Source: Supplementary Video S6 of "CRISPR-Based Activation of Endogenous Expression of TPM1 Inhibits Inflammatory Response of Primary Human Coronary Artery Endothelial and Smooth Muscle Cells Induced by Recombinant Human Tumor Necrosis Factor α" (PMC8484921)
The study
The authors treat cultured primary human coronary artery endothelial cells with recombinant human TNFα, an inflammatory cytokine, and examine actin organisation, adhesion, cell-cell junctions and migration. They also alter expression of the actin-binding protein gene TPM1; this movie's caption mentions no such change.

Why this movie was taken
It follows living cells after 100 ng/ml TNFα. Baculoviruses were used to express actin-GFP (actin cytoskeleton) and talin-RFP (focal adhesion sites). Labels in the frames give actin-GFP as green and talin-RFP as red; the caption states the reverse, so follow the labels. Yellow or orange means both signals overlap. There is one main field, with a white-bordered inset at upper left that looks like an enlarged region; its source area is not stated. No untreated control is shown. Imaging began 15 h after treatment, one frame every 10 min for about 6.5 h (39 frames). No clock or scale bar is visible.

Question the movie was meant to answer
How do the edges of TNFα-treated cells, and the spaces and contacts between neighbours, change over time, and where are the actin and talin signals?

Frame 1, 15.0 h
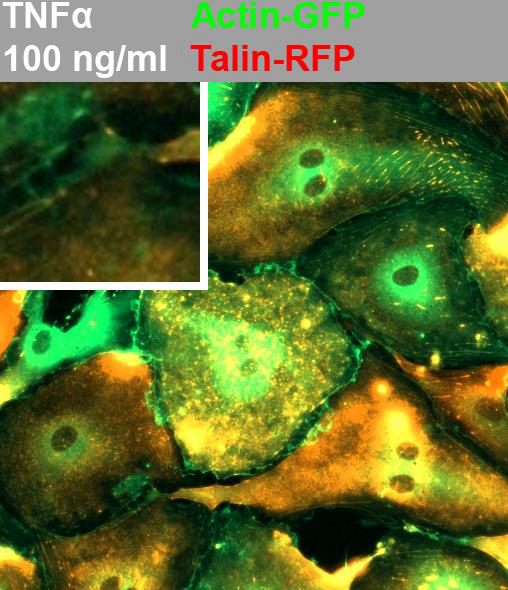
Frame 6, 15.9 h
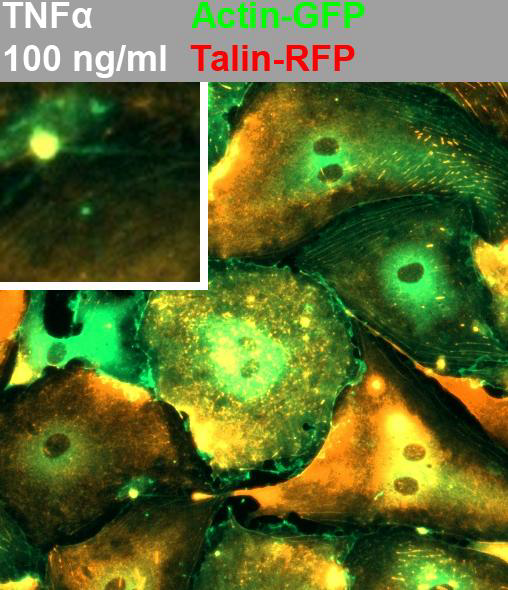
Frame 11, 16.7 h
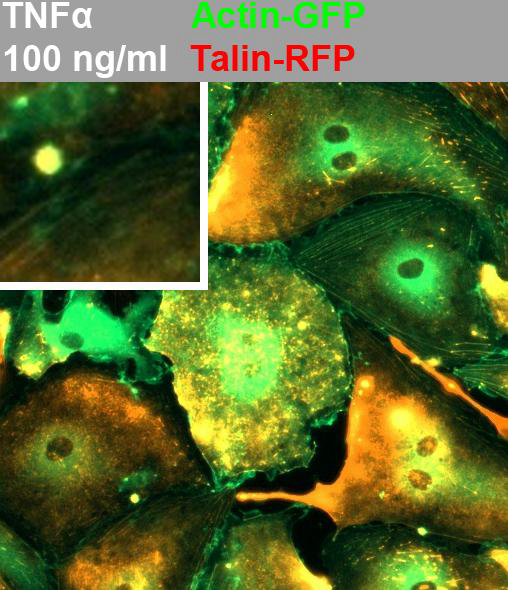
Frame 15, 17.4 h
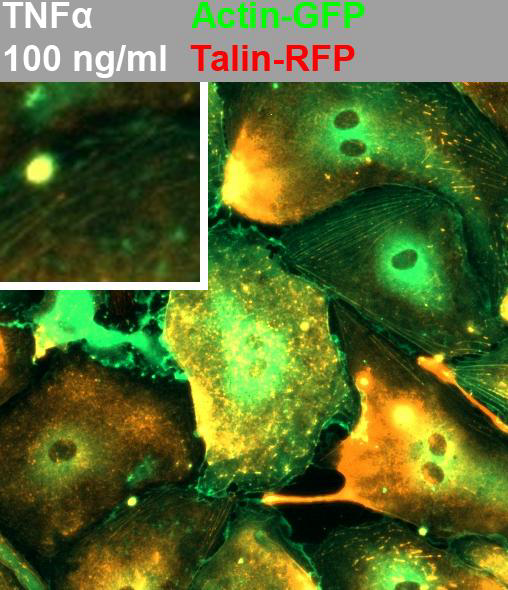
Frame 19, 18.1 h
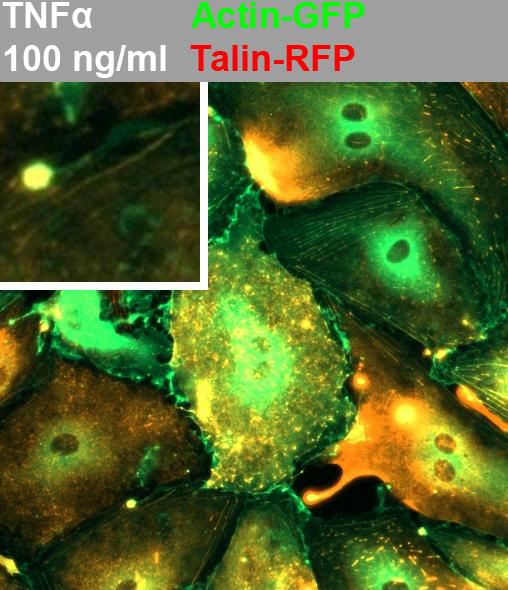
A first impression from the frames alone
A bright dome stays almost fixed for 6.5 h while the nuclei and cell body move past it, then becomes the bead that anchors the stalk. Seen: in the close-ups the dome keeps nearly the same place from 15.0 to about 20.5 h, shifts only slightly afterwards, and is still there at 21.5 h. Over the same time the two nuclei leave its side and pass out of the close-up. From 20.6 h it is the rounded bead between stalk and body, and the recoiling tip draws up almost against it. This weakens my earlier reading of that bead as newly gathered cytoplasm: the structure was there from the first frame and the cell narrowed around it. Inference: it may be cytoplasm draped over something held to the substrate (a corpse, an extracellular body, a remnant of another cell), a large engulfed body still tethered from below, or an unusually persistent attachment. If so, a fixed internal landmark decides where the trailing stalk forms and where its recoil stops.

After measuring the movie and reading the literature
A nearly stationary lump becomes a tail bead
In one TNFα-treated artery-lining cell, a bright lump beside the two nuclei moved little over 6.5 hours while the nuclei moved away, and the same lump, smaller and stretched, became the bead at the base of one trailing stalk.

The sighting holds for one cell; the mechanism does not follow. Three tests come out against, or fall short of, the stronger claims. Only 1 of 3 trailing tails examined in this movie formed at a large pre-existing dome, and the same cell made another tail without one. Only 1 of the cell's 2 domes became a bead at a stalk base. The recoiling tip was never seen to stop at the dome: it was still moving about 32 pixels per frame, 27 pixels away, when the movie ended. What the dome contains and whether it is attached cannot be tested, because both displayed colours are saturated there.

What is seen is clear. In the triangular cell with two nuclei, the dome is one unbroken band through all 39 frames, and close-ups show it becoming the bead at the base of the last stalk. From frame 1 to 31 the nuclei moved about 97 pixels and the dome about 19. Field drift was a few pixels, by a method that recovered a known imposed shift. The dome was not fixed: it crept, paused, and moved another 10 pixels as the stalk formed. The smaller dome moved about 25 pixels the opposite way before vanishing into the retracting edge.

The likeliest reading is thick cytoplasm left in a slow, adherent rear. The dome starts fused with the bright cytoplasm around the nuclei, shrinks, and lengthens along the stalk, although fading surrounding glow explains part of the shrinkage. Pooled frames 10 to 16 suggested that nearby cytoplasm moved faster than the dome, which would favour a special anchor, but interval by interval this held in only 19 of 31. Against plain cytoplasm, the lump stays round for hours. An engulfed or trapped body therefore remains possible.

Neither other movie opened repeats the sequence. Video 5 shows a bead shed from a tail that then stays almost in place; Video 7 was too short. No untreated control is listed, so nothing is claimed about TNFα.

The paper presents this movie as migrasome formation and describes adherent, contracting, beaded tails; Fig 10 sketches a swelling between tail and nucleus. Figs 3, 5, 7, 11 and Supplementary Fig S5 do not show this sequence. The nearest outside paper opened, PMC9950420, describes swellings forming on existing retraction fibres. Left as new is one example of a large tail bead prefigured hours earlier by a lump beside the nuclei.

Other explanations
1. Engulfed, trapped or overlying body (about 20%). For: round with halo; a second round dome; shed fluorescent bodies occur in these cultures (Video 5) and Figs 5, 7B and 10 show or draw bodies on cells. Against: no rim or separate outline seen; shrinks and stretches; not left behind. Clipping could hide a boundary.
2. Unusually persistent local adhesion beneath the dome (about 10%; may coexist). For: dome moves about 3 px while the tip recoils 67 px. Against: a released thin tip should move more than a thick base anyway; the dome crept about 20 px; talin there is clipped.
3. Stage drift, splice or repeated frames (<1%). Against; the nuclei move about 97 px in the same frames.
4. Bead newly gathered at the end (<3%). Against: continuous kymograph.

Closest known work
PMC8484921 (source; opened, passages and figures): same movie; retraction fibres, adherent tips, contraction, swellings, and the Fig 10 sketch. Differs: no dome followed from before the tail.
PMC9950420 (opened, passages; nearest outside paper): membrane swellings form on retraction fibres and mature into migrasomes. Same: bead on a tail. Differs: micron-size and formed on an existing fibre; here the lump is roughly nucleus-sized at first and precedes the fibre.
PMC7463699 (opened, passages): its introduction says long-lived rear adhesions stabilise the tail and must weaken for retraction. Differs: fibroblasts, dry mass, no dome.
PMC7617726, PMC11473597, PMC5712531 (abstracts only): migrasome reviews; endothelial cells named among non-professional engulfers.
Searches for an internal body seeding a tail bead gave no matching paper. Left as new: one example of a large tail bead prefigured hours earlier by a lump beside the nuclei.

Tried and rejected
Dark-spot nuclear tracking that jumped off the nuclei, replaced by a band-pass tracker checked on overlays. Brightness and talin under the dome: clipped. Dome moving independently of nearby cytoplasm: 19 of 31 intervals only. Dome as the rule for tail position: 1 of 3 tails. Small dome as a second fixed landmark: moved about 25 px the other way and was lost. Recoil stopping at the dome: tip still moving about 32 px/frame at the end. Video 5 bead as a repeat: shed from a tail end, not a pre-existing dome.

